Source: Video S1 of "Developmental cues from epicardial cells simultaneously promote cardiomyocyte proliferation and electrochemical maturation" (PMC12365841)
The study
The authors combine human iPSC-derived cardiomyocytes with iPSC-derived epicardial cells, in 2D layers and in 3D engineered heart tissues (cells cast in a fibrin gel), and test what the added cells do to cardiomyocyte proliferation and function.

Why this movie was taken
It is one of five movies, one per tissue condition, recording calcium transients. This one should be cardiomyocytes plus epicardial cells kept in the TGF-β inhibitor SB431542, which is used to prevent epithelial-to-mesenchymal transition. Tissues were assayed after about 29–30 days of culture. Single panel; the red signal should be a calcium-sensitive dye (not named in the main text), with brightness reporting calcium. The 2D recordings were paced; whether this tissue was paced is not stated. Scale bar 200 µm. There is no printed clock and the frame interval is not given.

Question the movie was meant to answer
Does calcium signal change over time in this tissue, and if so, where, with what time course, and how uniformly across the field?

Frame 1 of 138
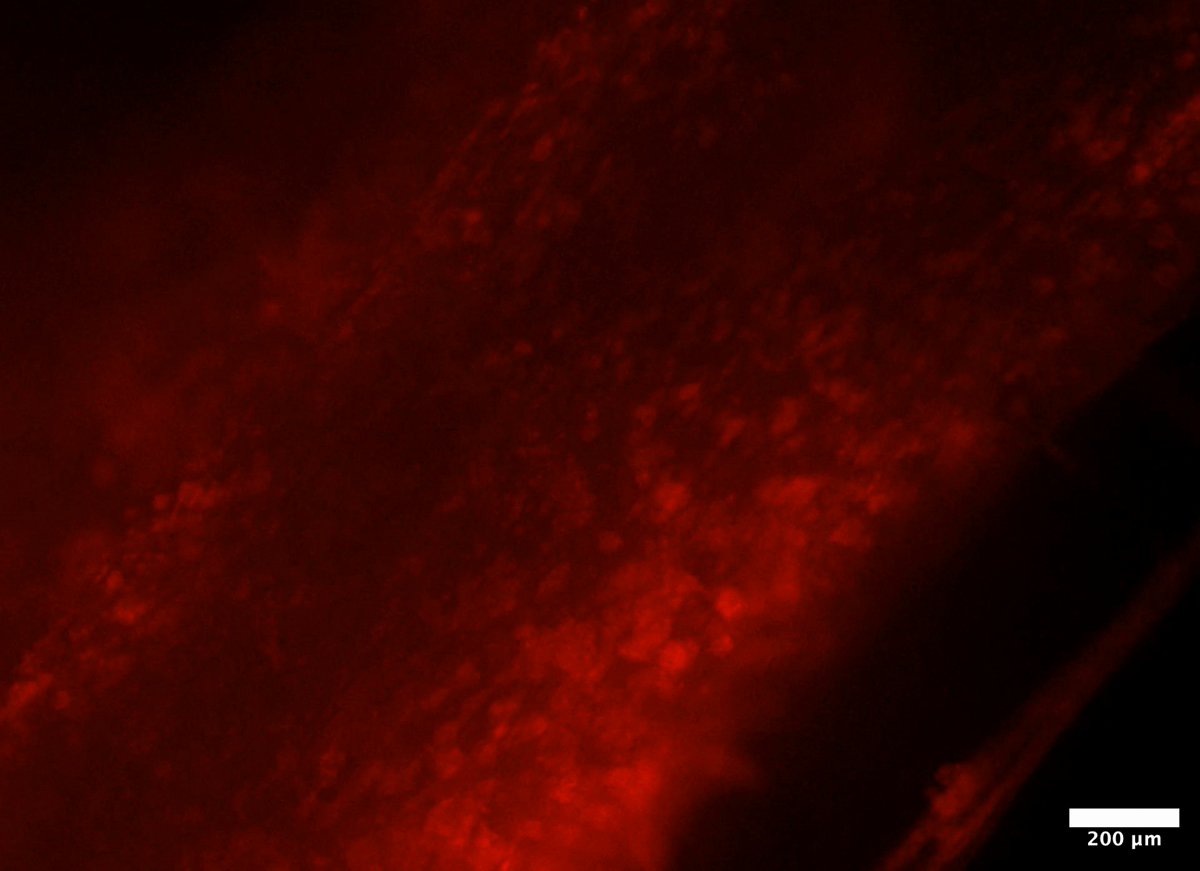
This looks like a strip of engineered heart tissue: human cardiomyocytes and epicardial cells that have probably remodelled their fibrin gel into a cable. Cells line up along its long axis, and a thinner cell-bearing strand runs separately beside the main edge. SB431542 blocks the TGF-β type I receptors (ALK4/5/7), so the epicardial cells should stay largely epithelial rather than become fibroblast-like.

In a working cardiomyocyte, an action potential opens L-type channels, and the calcium that enters triggers ryanodine receptors to release more from the sarcoplasmic reticulum. The calcium drives contraction, then SERCA and the sodium-calcium exchanger clear it. Gap junctions pass excitation from cell to cell, so a well-coupled tissue should brighten almost together, whereas poor coupling would leave patches or delays. The movie tests which occurs here.

At this moment the dye signal is low to moderate across most of the strip, which fits a tissue between beats, though one frame cannot establish that. Rounded and elongated cells are brightest along the margin facing the gap and in bands elsewhere. That pattern may reflect dye loading, cell density, tissue thickness or focus as much as calcium. The dye does not identify cell type, so cardiomyocytes can be recognised only if they go on to cycle calcium.

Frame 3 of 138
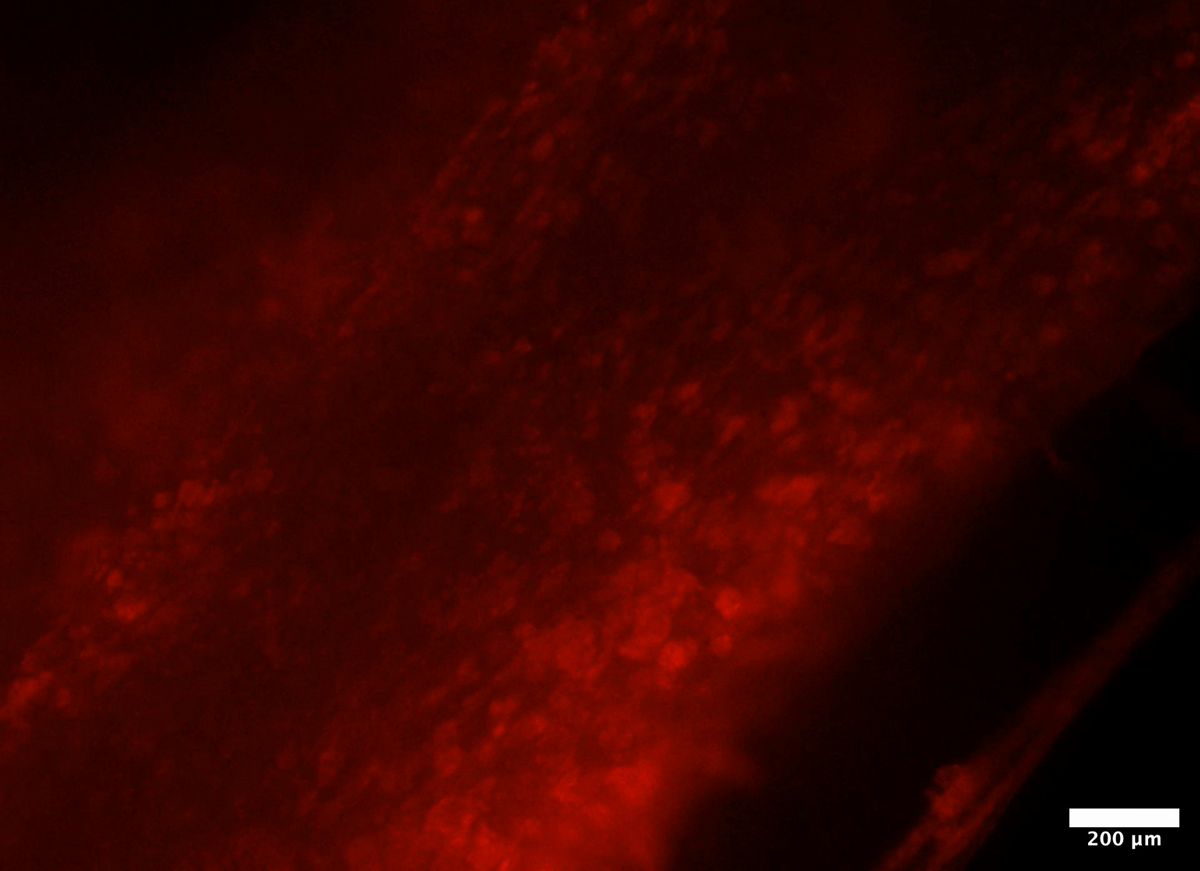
The tissue is probably finishing one calcium transient and starting the next. The dye signal falls by about 8% from the first frame to the second, then regains most of that loss by the third. Margin cells, dimmer interior and far-side bands share both steps, with no patch clearly leading or lagging.

One reading is that the cardiomyocytes complete the tail of an earlier beat, with SERCA pumping the last calcium back into the sarcoplasmic reticulum and the sodium-calcium exchanger exporting the rest, and that a new action potential then reopens L-type channels and ryanodine receptors. Bleaching cannot explain a fall that reverses at once. A lamp fluctuation could, so one dip is not yet proof of a beat.

The margin cells keep their order but shift by about 2 µm, which could be late relaxation of the previous contraction or passive drift. The bright margin cells stay bright throughout, which fits differences in dye loading or thickness better than local calcium release, though a steadily raised calcium level remains possible.

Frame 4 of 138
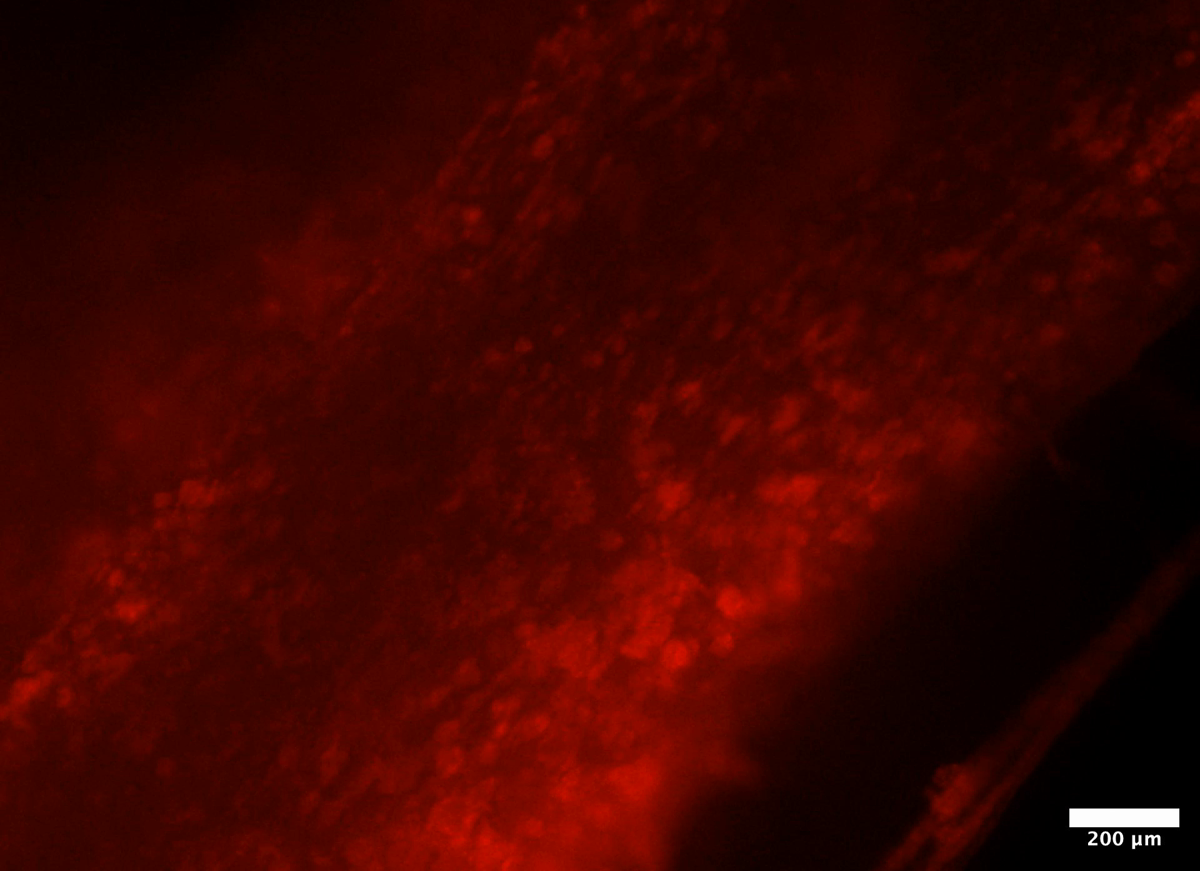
The tissue is probably on the upstroke of a calcium transient. Between these two frames the dye signal rises by about 11% across the strip, in the bright margin cells and in the dimmer interior, where individual cells now stand out better from the haze. No patch obviously leads, so either excitation crosses this field in less than one frame interval or the frames are too sparse to show a wavefront.

Underneath, depolarised cardiomyocytes would be admitting calcium through L-type channels and releasing more from the sarcoplasmic reticulum. Cells in the strip already move, by about 2 to 3 µm, with the margin cells moving a little more than most and keeping their order. In cardiomyocytes force normally follows the calcium rise by tens of milliseconds, so a frame interval longer than that would show both starting together. A brighter lamp would lift the signal everywhere but would not move the cells. A further climb, then decay and return of the cells, would confirm a beat. If it is one, the low signal just before was diastole.

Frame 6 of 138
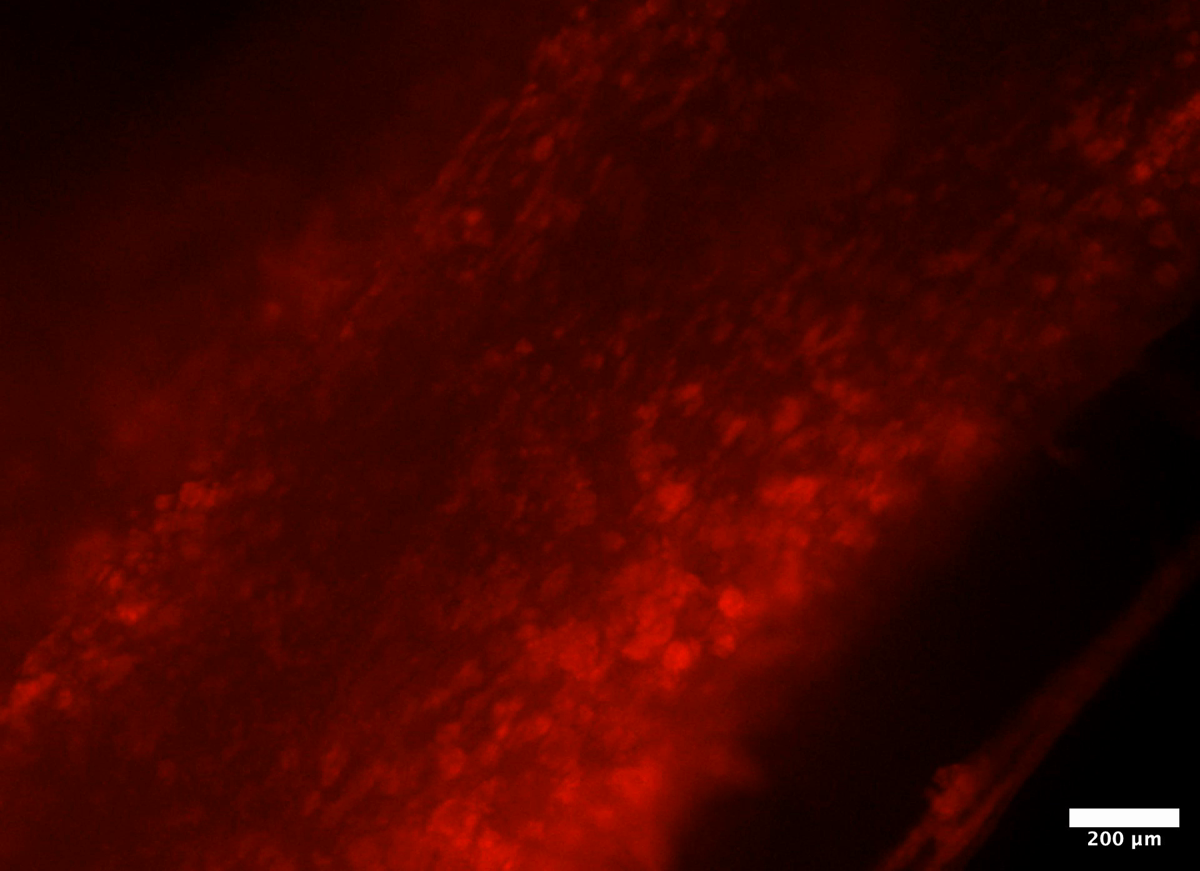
The cardiomyocytes hold calcium near its peak while the tissue goes on moving, probably because they are contracting. The dye signal climbs by another 4% or so and levels into a short plateau, with no patch clearly leading. That persistence makes a one-frame flicker unlikely.

The movement that began with the upstroke grows: cells across the strip shift by a further 3 to 4 µm while neighbours keep their order, and the bands change texture a little. This fits calcium binding troponin C and letting myosin pull on actin, so that cells strain one another through their junctions and matrix. The cell cluster on the separate strand hardly moves, so the whole field is not simply shifting with the stage. Some of the pull may come from tissue outside the view. Cells without their own calcium transient would be dragged too, so movement does not identify cardiomyocytes. Decay and return to the starting positions would complete the evidence for a beat.

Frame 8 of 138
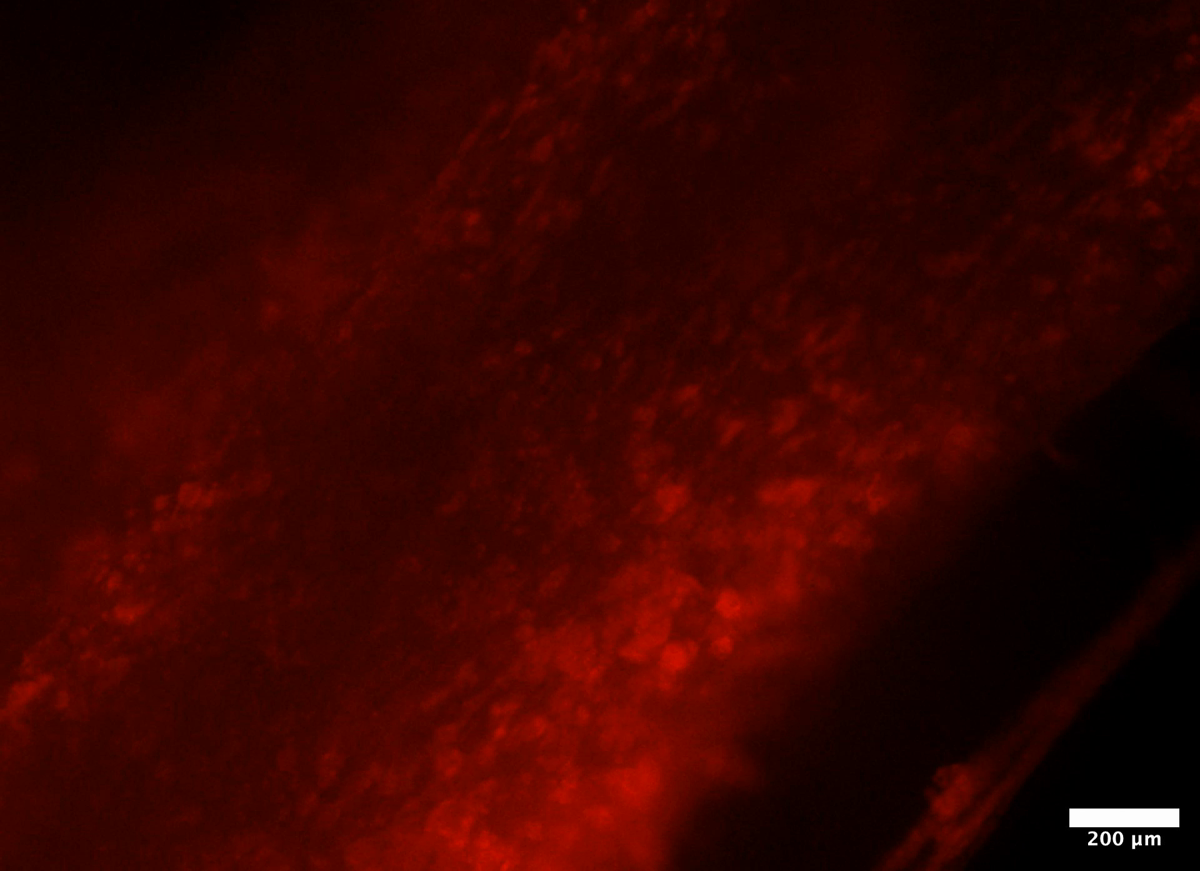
The cardiomyocytes are clearing calcium, so the rise noted earlier now has the decay that a transient needs. Dye signal falls by about 13% in two successive steps, in the margin cells, the dim interior and the bands on the far side of the strip, and no patch clearly stays high. In cardiomyocytes, such a decline means that ryanodine receptor release has ended and that SERCA and the sodium-calcium exchanger are outpacing calcium entry. The shared timing fits cells excited nearly together, although out-of-focus light from deeper layers also blurs local differences.

The cells shift by about 5 µm as the signal falls. They swing back along one direction while still moving on in another, so their path looks like part of a loop, and relaxation cannot be cleanly separated from the last of the contraction. Movement coupled to the signal makes a lamp fluctuation a poor explanation, and repeats would settle it. Cells that were brightest remain so, consistent with uneven dye loading or thickness.

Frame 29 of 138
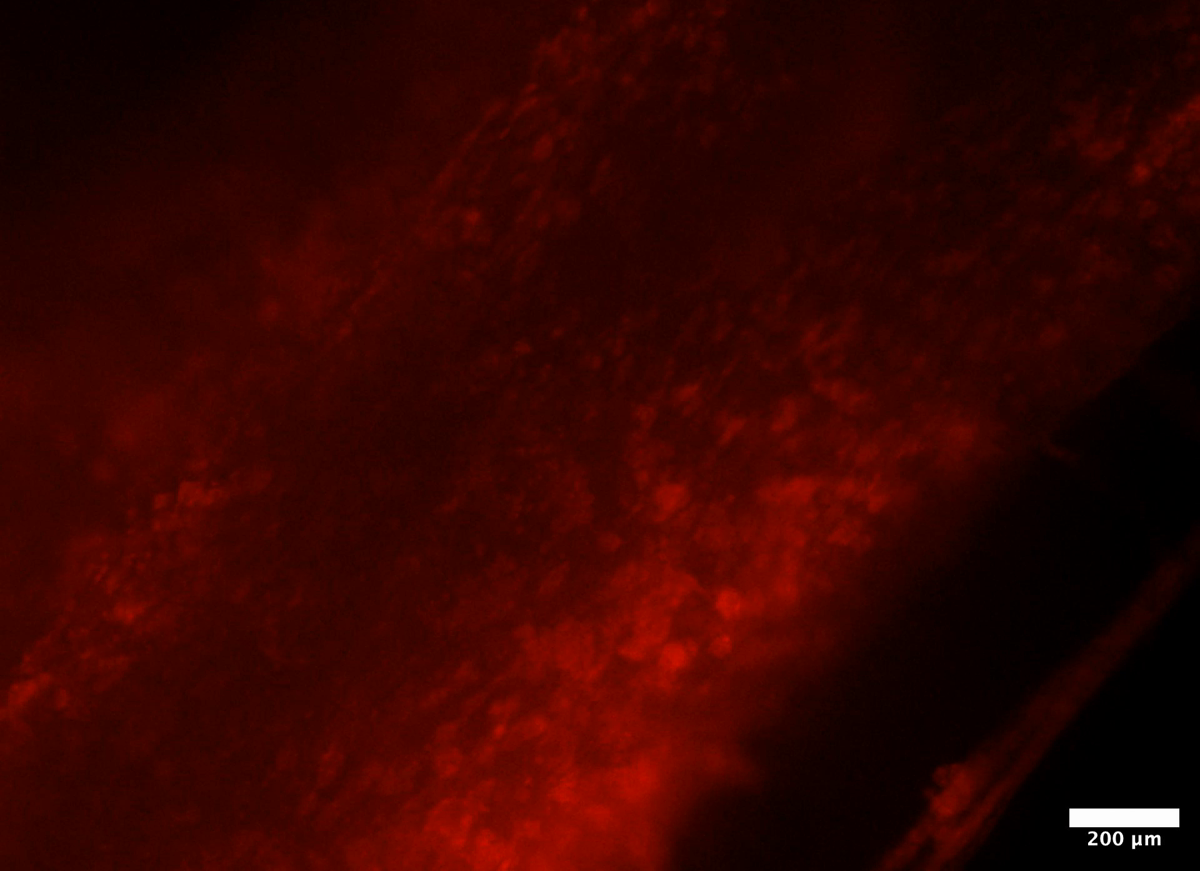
The tissue is beating repeatedly: three more calcium transients pass in this interval, peaking near frames 12, 19 and 26, about seven frames apart and nearly equal in height. In each, the dye signal climbs for about three frames in the margin cells, the interior and the far-side bands, then falls over three to four. Such even recurrence supports repeated calcium release and clearance over one chance fluctuation. No region visibly leads, though the sampling is too coarse to resolve conduction.

The tissue also contracts with every beat. Cells across the strip travel a small closed path about 5 to 7 µm across and return, keeping their order, while the cluster on the separate strand moves by about 1 µm or less. Beat-locked motion of the strip alone argues against periodic illumination. The signal swing stays modest, roughly a quarter above the low, perhaps because non-cycling cells and out-of-focus light dilute it. The current frame is late in clearance, and the unchanged overall pattern gives no clear sign of lasting change in tissue state.

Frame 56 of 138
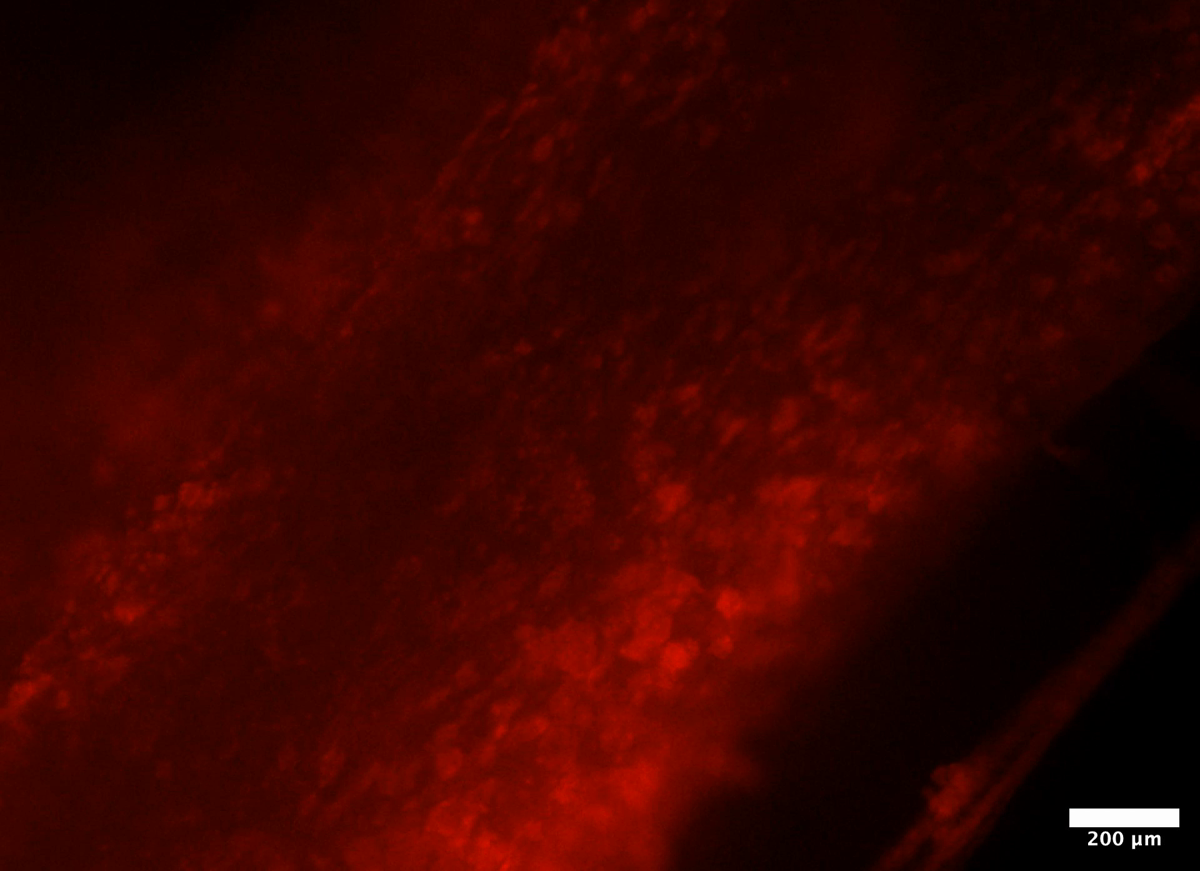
The cardiomyocytes are still cycling calcium in the same way, with four more transients at the same spacing, so the tissue keeps a sustained, coordinated beat. In the latest cycle the dye signal falls to a low, climbs over about two to three frames to a short plateau, and is declining again in the current frame. The higher signal than in the previous frame therefore reflects a different point in the cycle, with clearance still incomplete. The margin, interior and far-side bands follow together, and no region is seen dropping out.

Similar cycle shape and swing, with no obvious loss of signal, argue against marked bleaching, calcium overload or fading release. Recurrence could come from spontaneous pacemaking or external pacing. The upstroke is steeper than the decline: the largest one-frame rise is about twice the largest one-frame fall. That is the expected asymmetry when fast ryanodine receptor release is followed by slower SERCA and exchanger clearance.

Cells still travel about 6 µm in each beat and return to nearly the same places, so contraction continues and leaves no lasting remodelling.

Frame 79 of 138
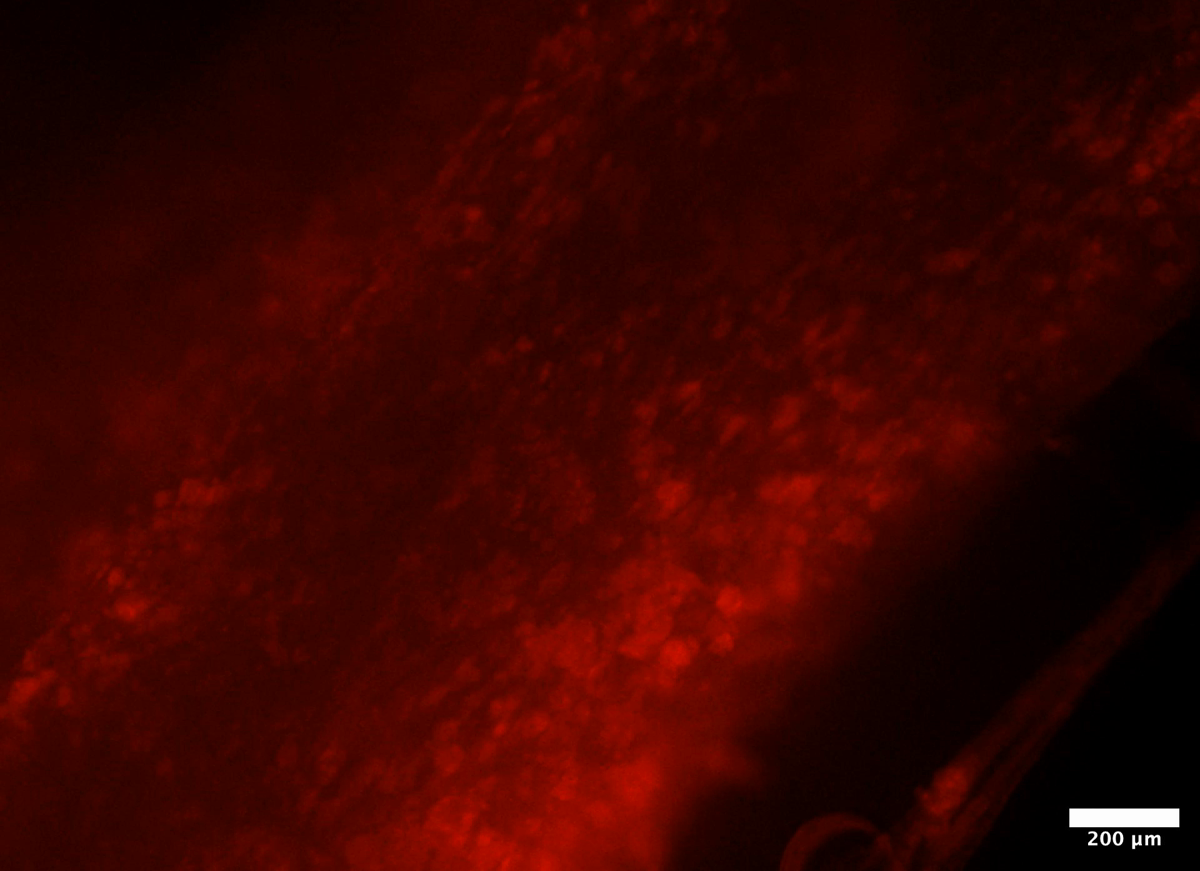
The separate strand has suddenly given way while the main tissue keeps beating. Between frames 67 and 68, within one frame interval, the strand shifts, its cell cluster jumps about 16 µm, and a curved, loop-like piece nearly 200 µm wide appears beside it, next to where one of the strand's two lower branches had run. The cluster springs most of the way back within about three frames, then creeps some 10 µm toward the main tissue. A fast recoil followed by slow creep fits release of stored tension in a viscoelastic strand, probably a slipped or broken branch that curled up; growth or migration is far too slow. The release falls near a calcium peak, when contraction may pull hardest, but one coincidence does not show that the beat caused it.

The cardiomyocytes go on cycling calcium together, with three more transients peaking near frames 61, 68 and 75. The latest falls over about three frames and the next is already rising. Cells in the main strip sit within 1 µm of their positions one beat earlier, and the rhythm keeps its phase, so the rearrangement did not disturb the shared beat.

